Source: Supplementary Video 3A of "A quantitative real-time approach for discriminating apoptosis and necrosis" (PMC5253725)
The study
The authors make a human U251 cancer cell line stably carrying two fluorescent probes, treat it with various drugs, and film it live to tell types of cell death apart in single cells. One probe, ECFP-DEVD-EYFP, is soluble; active caspases cut its linker, which ends FRET, so ECFP emission rises and EYFP emission falls. Being soluble, it can also escape through a permeable membrane. The other, Mito-DsRed, is an insoluble red protein targeted to mitochondria.

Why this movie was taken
It follows cells treated with CCCP (5 µM), a mitochondrial uncoupler. The drug is taken from the text, as it is not printed on the frames. It is a single-panel confocal view that appears to be the merged ECFP (blue), EYFP (green) and DsRed (red) channels; uncut probe looks green. Images were taken every 15 min; the printed clock runs from 0 to about 36.5 h. Frames are repeated in the file. Scale bar 50 µm.

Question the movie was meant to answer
Do cells given CCCP activate caspases, lose the soluble probe, both or neither, and when does this happen in each cell?

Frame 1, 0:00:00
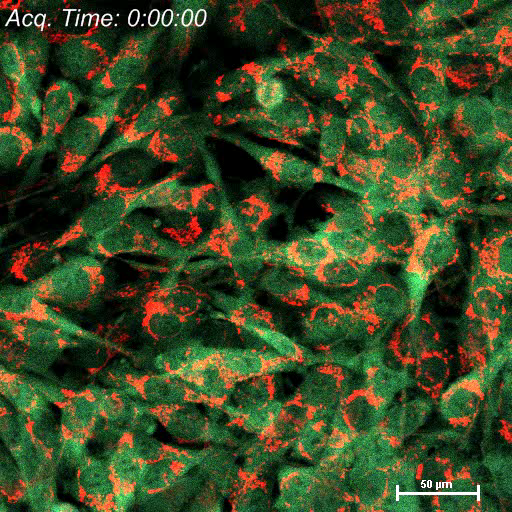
These are human U251 glioma cells in a crowded, nearly confluent layer, and they still look alive: most are spread or spindle-shaped, with long processes passing over neighbours. The uncut ECFP-DEVD-EYFP probe fills the cytoplasm and, often more dimly, the oval nuclei. EYFP emission dominates in essentially every cell, so FRET is intact and there is no sign of widespread caspase activity. The filled cell bodies also show that plasma membranes are holding the soluble probe in. Its uneven brightness probably reflects expression level and cell thickness. One compact, rounded, bright cell may be dividing or loosely attached; its EYFP signal gives no evidence of cleavage.

Mito-DsRed marks mitochondria gathered around nuclei, in crescents and granular clusters. Mitochondria normally pump protons outward and use the returning flow to make ATP. CCCP carries protons back across the inner membrane, collapsing that gradient. Cells may survive on glycolysis, die by apoptosis, or, if ATP runs too low to support caspase activation, die by necrosis. A rise in ECFP over EYFP would report caspase cleavage; loss of both with Mito-DsRed retained would report membrane rupture. Already-imported DsRed marks mitochondria but does not measure their potential, so this frame cannot show whether uncoupling has begun.

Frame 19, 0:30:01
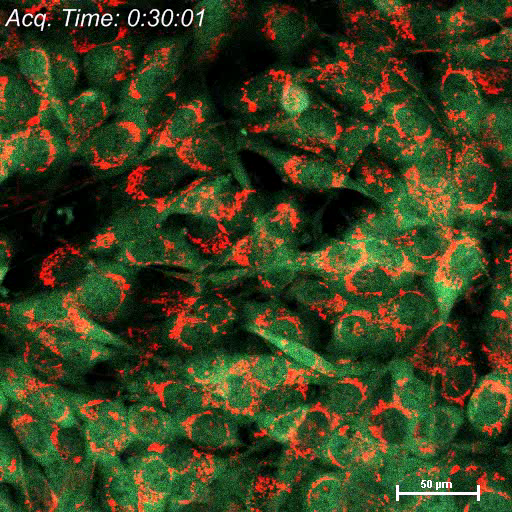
Half an hour in, the cells are still holding the soluble probe and keeping it uncut. EYFP emission still dominates in cell bodies and nuclei, and no cell that can be followed has turned toward ECFP or emptied while keeping its Mito-DsRed. If CCCP is already draining the proton gradient, the cells are probably covering their ATP needs by glycolysis, which glioma lines use heavily, so uncoupling alone has not yet brought on caspase activation or membrane rupture.

Mitochondria remain clustered around nuclei and look more granular in some cells. Uncouplers are known to fragment mitochondria within minutes, but a small focus change could give the same look. The cells' shared displacement is field drift, not migration. The compact bright cell has stayed round without dividing. A small pale body now lies in a cell-free gap; it may be a remnant of a dead cell, but it cannot be traced to a death here.

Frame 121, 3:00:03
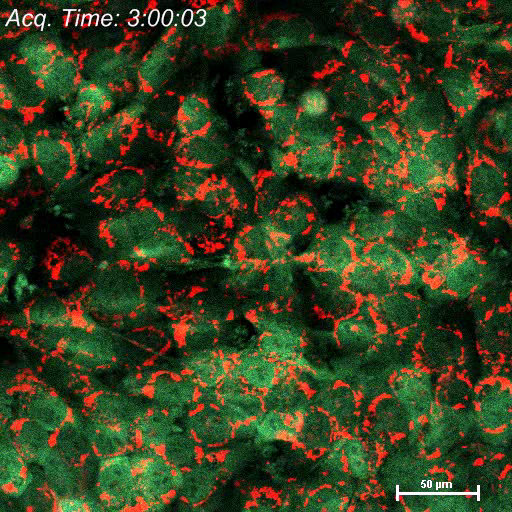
Three hours in, the cells are reorganising their mitochondria and shape but are not visibly dying. The dense perinuclear crescents of Mito-DsRed have loosened into separate clumps and short thick pieces, often ringing the nuclei. The change is modest and gradual and appears across the field. That fits uncoupling, but a slow focus shift as the cells thicken could contribute, and no untreated cells are shown for comparison. In other cells, lost potential activates OMA1, which cleaves the fusion protein OPA1, so fission wins (PMC5346411); clumping may follow.

Several cells have also lost their long processes: the bright spindle cell and a tailed neighbour look shorter and broader. Low ATP probably weakens actin and adhesion, though a focal shift may hide some processes. From about two hours, fine probe-bearing fragments collect in the gaps, perhaps shed blebs or process remnants.

EYFP still dominates, and cell bodies retain probe, so neither caspase cleavage nor membrane rupture is evident. A few probe-poor cells with strong Mito-DsRed were already dim at 30 minutes. The compact round cell has still not divided.

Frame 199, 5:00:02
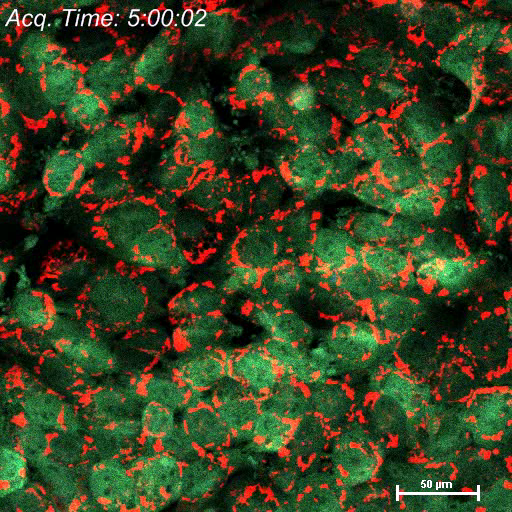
The cells keep pulling in and rounding, but their membranes still hold the probe and caspases remain undetected. One flattened cell at the left, its mitochondria first along opposite sides, compacts between about 3:30 and 5:00 into a smaller, brighter oval with mitochondria tight around the nucleus. Brightening argues against leakage: the same probe is probably packed into a thicker or smaller body. The long process near the field's middle fades by 4:00, and a cell near the upper right narrows into a curved tail beside a widening gap. Weakened adhesion and continued contractility would explain all three, with low ATP a possible cause, though ordinary motility could contribute.

Mitochondria stay as coarse clumps and perinuclear arcs rather than rebuilding a fine network, consistent with sustained uncoupling. Two probe-poor cells retain Mito-DsRed and faint nuclear probe without obvious further loss, so low expression fits at least as well as earlier rupture. EYFP still dominates across the layer, including in the compacting cell, so this rounding precedes any detectable cleavage.

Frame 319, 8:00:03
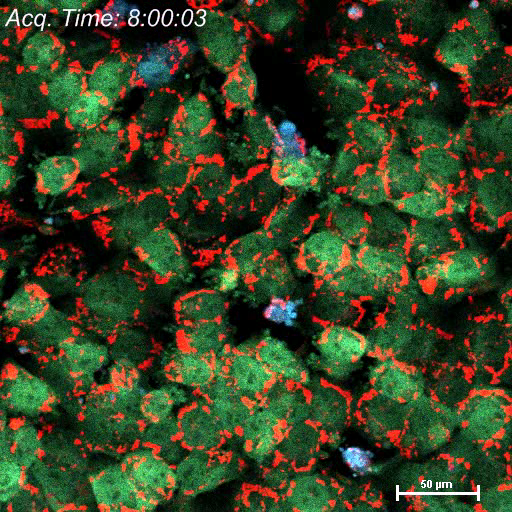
Caspases have now switched on in a handful of cells, one cell at a time. Near the lower right, a cell that is uncut at 5:00 and barely shifted at 5:30 is ECFP-rich at 6:00 and a shrunken, blebbing body by 6:30. A cell in the middle of the layer is uncut at 7:00; by 7:30 its cytoplasm has turned toward ECFP while its nucleus lags, and by 8:00 it has collapsed. Beside the widening upper gap, a flat uncut cell at 7:30 is an ECFP-rich, blebbing body by 8:00, so cleavage and collapse together can take half an hour or less. At the upper left, another cell turns toward ECFP but stays broader, perhaps because it is earlier in the process.

These cells keep the cleaved probe along with clumped Mito-DsRed, so their membranes still hold: this fits apoptosis, not necrosis. Uncoupled mitochondria probably released cytochrome c, with glycolysis supplying enough ATP for caspase activation. Acidification could also dim EYFP, but the accompanying shrinkage and blebbing favour cleavage.

Gaps open as dying cells detach; the compact round cell is no longer recognisable, its fate unclear. Most cells remain EYFP-dominant despite sharing the drug, suggesting different thresholds. No clear probe loss with retained Mito-DsRed has appeared.

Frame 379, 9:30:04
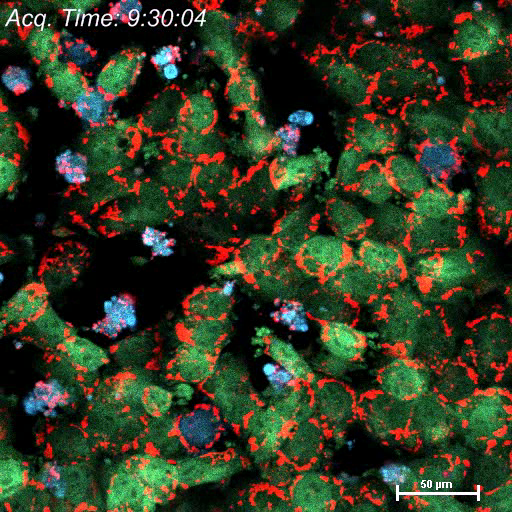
Caspase activation is now spreading rapidly through the layer: ECFP-rich cells rise from a few to about fifteen, still intermixed with EYFP-dominant neighbours. A broad cell left of centre shows the order of events. At 8:30 it is flat and uncut; at 9:00 it is still spread, but its cytoplasm has turned toward ECFP ahead of its nucleus; by 9:30 it is a small blebbing body. Cleavage therefore comes first, probably by caspases acting in the cytosol before reaching the nucleus. Collapse follows, probably as they cut adhesion and cytoskeletal proteins and release ROCK1-driven contraction. The broad upper-left cell noted at 8:00 had likewise collapsed by 8:30.

Several newly converted cells are still broad, with fragmented mitochondria around the nucleus. Shrinkage and detachment open the large gaps. The bright blebs keep cleaved probe, including a body probably about three hours old, so apoptosis has not visibly progressed to membrane rupture.

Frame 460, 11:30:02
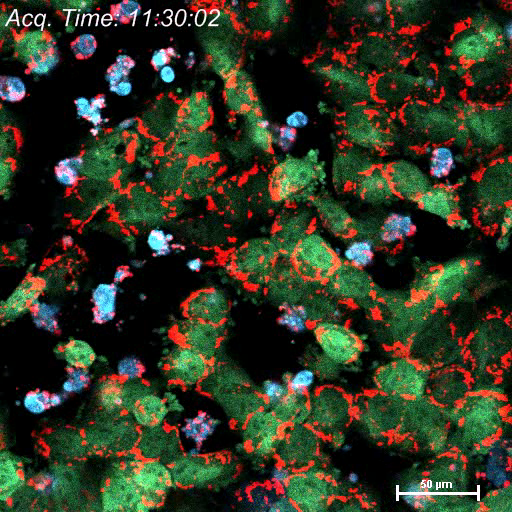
Caspase activation keeps recruiting cells, raising the ECFP-rich bodies from about fifteen to some two dozen, and each cell commits abruptly. Two touching cells right of centre are EYFP-dominant at 10:30, ECFP-shifted but still broad at 11:00, and shrunken, blebbing bodies by 11:30. This repeats the cleavage-then-collapse order, with little time between. Adjacent cells may be sisters sharing similar apoptotic protein levels, or may simply share local stress. Two cells near the lower edge have just converted and remain broad, so they probably collapse next.

Blebbing alone does not report caspases: a cell beside the upper central gap keeps a cluster of uncut-probe blebs throughout these two hours, perhaps because low ATP weakens its membrane–cortex attachment. A slender, similarly blebbing cell lower in the layer is replaced by ECFP-rich material by 10:00, so some such cells may later convert.

Older bodies beside the left-hand gap have become smoother and more compact, yet still hold bright cleaved probe. Their membranes therefore remain largely intact, and secondary necrosis is not yet evident.

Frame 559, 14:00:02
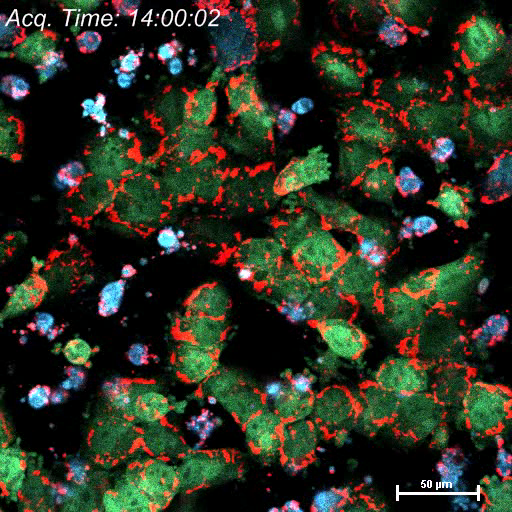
Caspase activation continues to recruit cells one at a time, with at least seven new conversions. In the right-hand trio, the middle cell is uncut at 12:30, ECFP-shifted but still broad at 13:00, and a blebbing body by 13:30. A cell near the right edge keeps the same timetable, and one at the upper right turns at 13:30 and collapses by 14:00. Two more, at the top and right edge, have turned by 14:00 but remain broad. Waiting times vary by hours while execution takes about half an hour, probably because a variable delay precedes a self-amplifying, switch-like caspase step.

The trio's outer neighbour is pulled in and isolated by 13:30, yet still uncut. The blebbing cell beside the upper central gap also keeps uncut probe, strengthening the case that blebbing and retraction can occur without detectable DEVD cleavage.

Most older bodies remain bright with cleaved probe. A star-shaped one in the lower gap is fragmented into blebs but ends the interval with about the ECFP it had at 11:30, so its membranes still hold.

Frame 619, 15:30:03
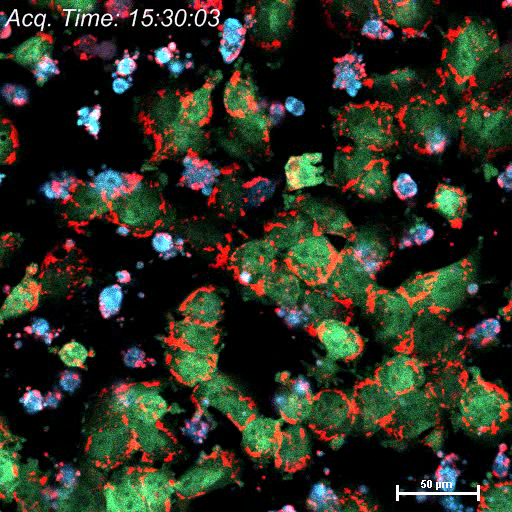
Caspase activation is working through the upper-left sheet cell by cell. Its middle cell is broad and uncut at 14:30 and a blebbing, ECFP-rich body by 15:00. A left-hand neighbour, uncut at 15:00, has collapsed by 15:30, as a darker cell to the right turns toward ECFP. An uncut cell to the upper right of this sheet also collapses between 15:00 and 15:30, while the broad converted cell at the top had shrunk by 14:30. Neighbours touching the new bodies remain uncut, so shared history or local stress may align thresholds, but death does not simply spread by contact.

One older body at the upper left, about six hours past its own conversion, may now be undergoing secondary necrosis: it holds cleaved probe at 15:00, but by 15:30 Mito-DsRed remains beside a faint smear. Drift out of focus could also explain this, although neighbouring bodies stay bright. The star-shaped body still holds most of its ECFP. The trio's outer neighbour remains uncut.

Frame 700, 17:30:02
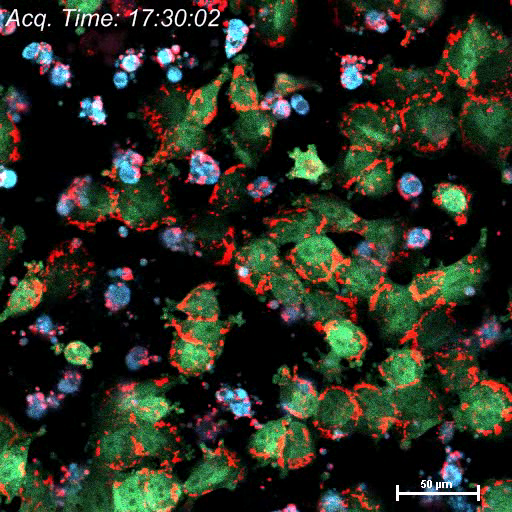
Caspase activation continues, but recruitment has slowed: I can trace only two clear new conversions in two hours. The elongated cell linking the stacked column to the lower pair is uncut at 15:30; by 16:00 its cytoplasm has turned toward ECFP while its nucleus still lags, and by 16:30 it is a blebbing body. This again fits cleavage beginning in the cytosol. An uncut cell at the upper left converts by 16:00 and then compacts, while the dark cell already turning at 15:30 shrinks to a small body.

Survivors touching these bodies stay uncut. The column grows uncut-probe blebs after losing its neighbour, and an isolated bright cell changes from notched to star-shaped without cleavage, so cortical instability does not require caspases. The most sensitive cells have probably already died.

Several older bodies dim, notably one below the column, where faint Mito-DsRed outlasts most ECFP. This could be early secondary necrosis, although focus drift could contribute.

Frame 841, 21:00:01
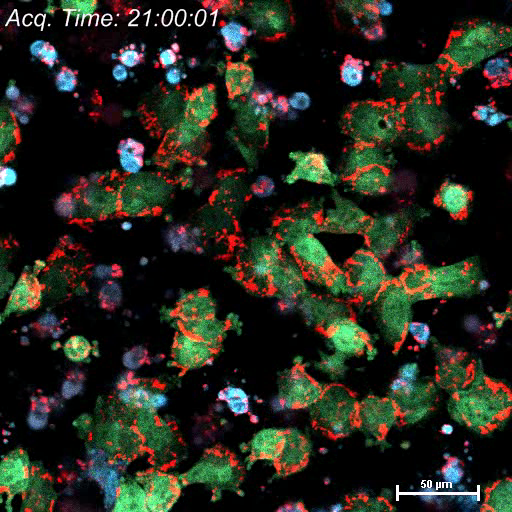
Two processes now overlap: survivors are still activating caspases, and some older apoptotic bodies appear to be losing membrane integrity. At least five more cells convert, so the lull at 17:30 was not the end of recruitment. The dim cell beside the lower-right cluster turns by 18:00 and then shrinks, two at the upper right are still broad when ECFP-rich around 19:00 but have collapsed by 21:00, and a bright rounded cell above the lower chain turns between 18:30 and 19:00.

Secondary necrosis is clear in at least three bodies. The one beside the isolated uncut cell, which converted at 13:00, holds bright cleaved probe at 18:00, dims by 18:30 and by 19:00 is a pale ghost with Mito-DsRed remnants. A lobed body at the upper left loses most of its ECFP between 18:00 and 18:30, and another, left of the star-shaped cell, does so between 19:30 and 20:00; both keep Mito-DsRed. Stable neighbours argue against focus alone; unengulfed bodies probably exhaust their ATP and rupture.

No uncut cell visibly empties first. Survivors still change shape, including one elongating by the central gap, so their cytoskeleton remains active.

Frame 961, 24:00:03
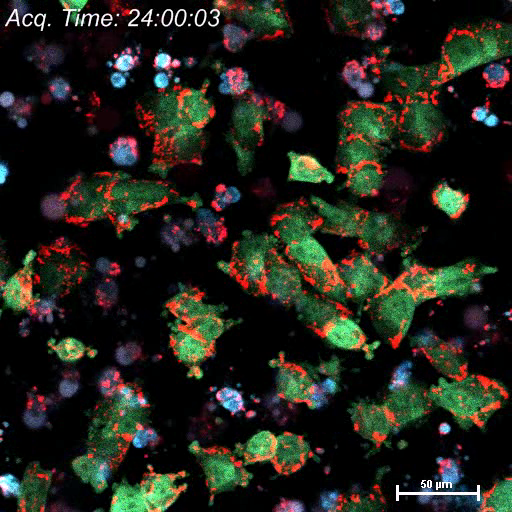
Survivors are still activating caspases as older apoptotic bodies lose their probe. In the lower chain, one cell is uncut at 23:00, ECFP-rich but still broad at 23:30 and a blebbing body by 24:00, leaving a gap; execution is as fast as it was hours earlier, so the lateness probably lies upstream in the delay. The rounded cell at the top of the upper column converts between 23:00 and 23:30, and the lower-left pair loses its right-hand member around 23:00, leaving a compact ECFP-rich body beside the survivor.

The dim cells left of the central cluster become ECFP-rich bodies between 22:00 and 22:30. They therefore still held intact probe, so their dimness probably reflected low expression rather than rupture.

Two bodies at the upper left fade around 22:30 while neighbouring bodies stay bright, fitting cell-by-cell secondary necrosis. I see no uncut cell emptying. Some survivors remodel: the star-shaped cell loses projections and the right-hand elongated cell extends a tip, so they still have energy for cytoskeletal work.

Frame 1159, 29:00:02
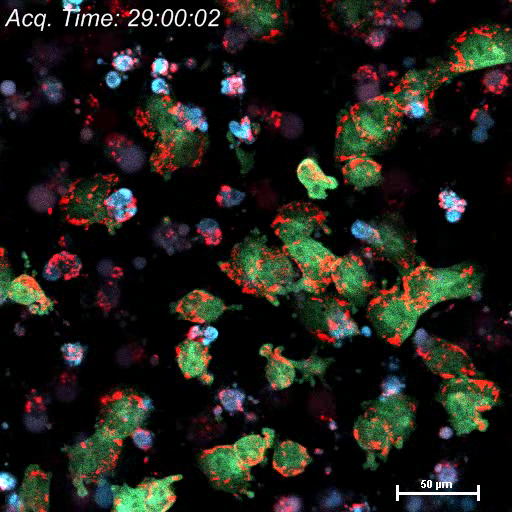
Survivors are still activating caspases one by one, at least eight in five hours, and each still holds its probe when the ECFP shift comes. One member of the stacked trio has converted by 25:00, splitting it in two, and the lower cell of the upper column and the elongated cell below the upper-left group convert by 26:30. The isolated right-hand cell is uncut at 27:00, ECFP-rich with its outline unchanged at 27:30 and a blebbing body by 28:00. Two bright cells, the small lower-left one and the one at the tip of the chain below the central cluster, convert between 28:30 and 29:00 after carrying uncut-probe blebs or protrusions for about seventeen and ten hours. Such instability can therefore long precede detectable cleavage, probably reflecting prolonged energy stress.

The upper-column cell leaves behind a tapered piece with no obvious Mito-DsRed. It stays uncut beside the ECFP-rich body, as if caspases need to be switched on in each compartment separately.

Older bodies fail at different speeds. The one left of the upper-left group dims over several hours while becoming a larger, pale sphere with Mito-DsRed to one side; the lower-chain body that converted at 23:30 loses most of its ECFP between 28:00 and 28:30. Both fit secondary necrosis. I still see no uncut cell emptying; roughly three dozen survivors stay EYFP-dominant.

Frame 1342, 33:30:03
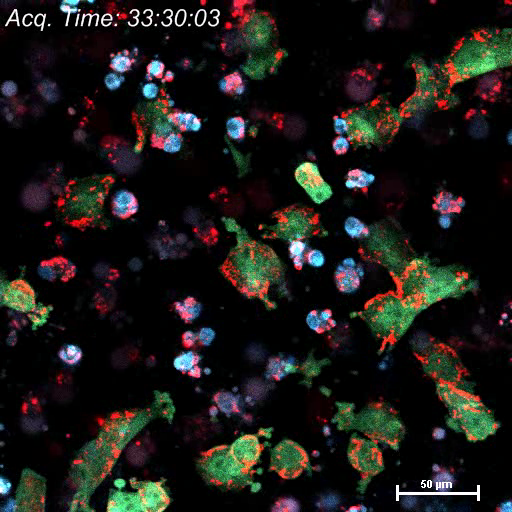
Survivors are still committing to caspase activation one by one, with about eight conversions leaving roughly two dozen EYFP-dominant cells. The central cluster's bright middle cell is uncut at 29:30 and an ECFP-rich, blebbing body by 30:30. Its right-hand member is uncut at 32:00, ECFP-rich but still broad at 32:30, and compact by 33:30. A small cell below the cluster keeps uncut-probe protrusions until 32:00 before converting. Even after thirty hours, execution probably remains fast once started, so the spread in timing still points to the preceding delay.

Two older bodies left of the cluster lose ECFP in turn: one around 30:30, the other by about 32:30. Both leave Mito-DsRed behind, as expected when soluble probe escapes in secondary necrosis. No uncut cell visibly empties first.

Remaining cells still remodel: the lower-left pair merges into one elongated outline with an extended tip, the large central cell grows a knobbed protrusion, and the isolated bright cell smooths into a rod. This suggests they retain some ATP, probably glycolytic.

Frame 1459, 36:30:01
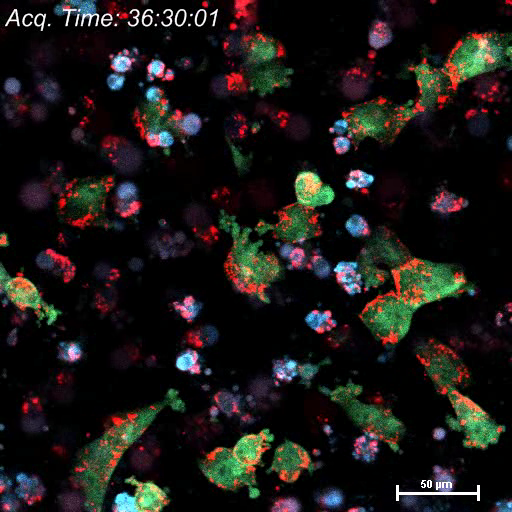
Both late processes continue, and this interval shows how older apoptotic bodies fail. One beside the top pair is compact and ECFP-rich at 33:30, becomes a smooth sphere with Mito-DsRed pushed to one side by 34:30, then fades, swelling from about 13 to 16 µm across. The body above the small tapered fragment is bright at 34:30, swells from about 13 to 16 µm by 35:00 as it dims, and is nearly empty of ECFP by 35:30. Such swelling alone could halve the brightness, so the first dimming may be dilution, with leakage following as ion pumping fails. Another, beside the left-hand uncut cell, segregates its mitochondria while ECFP is still bright.

At least three more cells activate caspases: one below the lower-right cell by 34:00, the bottom-left corner cell by 35:30, and half of the neighbouring bright pair by 36:00. A star-shaped piece attached to the small dead cell below the cluster stays uncut until 35:30, about three hours after that cell converted, then shifts well toward ECFP by 36:30. Cleaved probe or active caspase may spread into it late. About twenty cells remain EYFP-dominant, several still remodelling, such as the central cell with its multiplying knobs.

Through 36.5 hours, the traceable deaths run caspase cleavage first, probe loss later if at all. I saw no clear primary necrosis.

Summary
CCCP carries protons back across the inner mitochondrial membrane, so U251 cells must live largely on glycolysis while damage signals build toward a caspase threshold. At 0:00 a nearly confluent layer holds uncut probe and granular perinuclear mitochondria. By 3:00 to 5:00, Mito-DsRed has loosened modestly into separate clumps and cells retract and round, with no detectable cleavage. From about 6:00, single cells switch: ECFP rises over EYFP, often while the cell is still broad, then within about 30 to 60 minutes it collapses into a blebbing body. About fifteen bodies are present by 9:30 and some two dozen by 11:30. Conversions then continue one by one to 36:30, when about twenty cells remain uncut. Execution stays fast while waiting times vary by a day or more, which suggests a variable delay before a self-amplifying caspase step. From about 15:30, and clearly from 17:30 to 18:30, some older bodies lose ECFP but keep Mito-DsRed, as expected when unengulfed apoptotic cells run out of energy and rupture. In traced bodies this comes about 5 to 9 hours after conversion; others are still bright after more than a day.

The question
Most cells activate caspases. Some then lose the soluble probe hours later, some still hold it, and a minority do neither by 36:30. I saw no clear case of an uncut cell emptying first. In another movie of the study, by contrast, a field loses uncut probe without turning ECFP-rich and keeps its Mito-DsRed. The movie answers the question partly. The order is clear in traceable cells: 6:00 shows the first ECFP-rich cell, 14:00 shows broad converted cells beside collapsed bodies, and 24:00 and 36:30 show pale bodies with retained Mito-DsRed beside uncut survivors. Limits remain: frames are 30 minutes apart, detached or drifting cells escape tracking, focus and swelling can mimic probe loss, and without an untreated control the movie alone cannot assign every death to CCCP.

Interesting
First, some cells carry uncut-probe blebs or knobs for many hours, up to about seventeen before one converts, and the central cell is still multiplying them at 36:30. Low ATP may weaken membrane–cortex attachment without caspases. I am confident of the blebbing, not the cause. Test with an ATP sensor, ezrin imaging and a pan-caspase inhibitor.

Second, in at least three cells (7:30, 9:00 and 16:00) the cytoplasm shifts toward ECFP before the nucleus. Caspases may act in the cytosol first, or cut probe may enter the nucleus slowly. A tapered piece left behind at 26:30, with no obvious mitochondria, stays uncut for ten hours beside its dead cell, which also points to local activation. Confidence is moderate, given few cells and 30-minute sampling. Test with faster ratio imaging of nucleus- and cytosol-restricted probes.

Third, older bodies become smooth spheres with Mito-DsRed pushed to one side, two of them widening from about 13 to 16 µm as ECFP dims. Dilution by swelling may account for much of the first dimming, with leakage following, either as ion pumps fail or through regulated rupture: GSDME can permeabilise membranes in secondary necrosis (PMC8720079), and swelling can drive NINJ1 to assemble (PMC10657445). I am fairly sure of the swelling, unsure of the mechanism. Test with a membrane-impermeant DNA dye, osmotic protectants such as PEG, and knockouts.

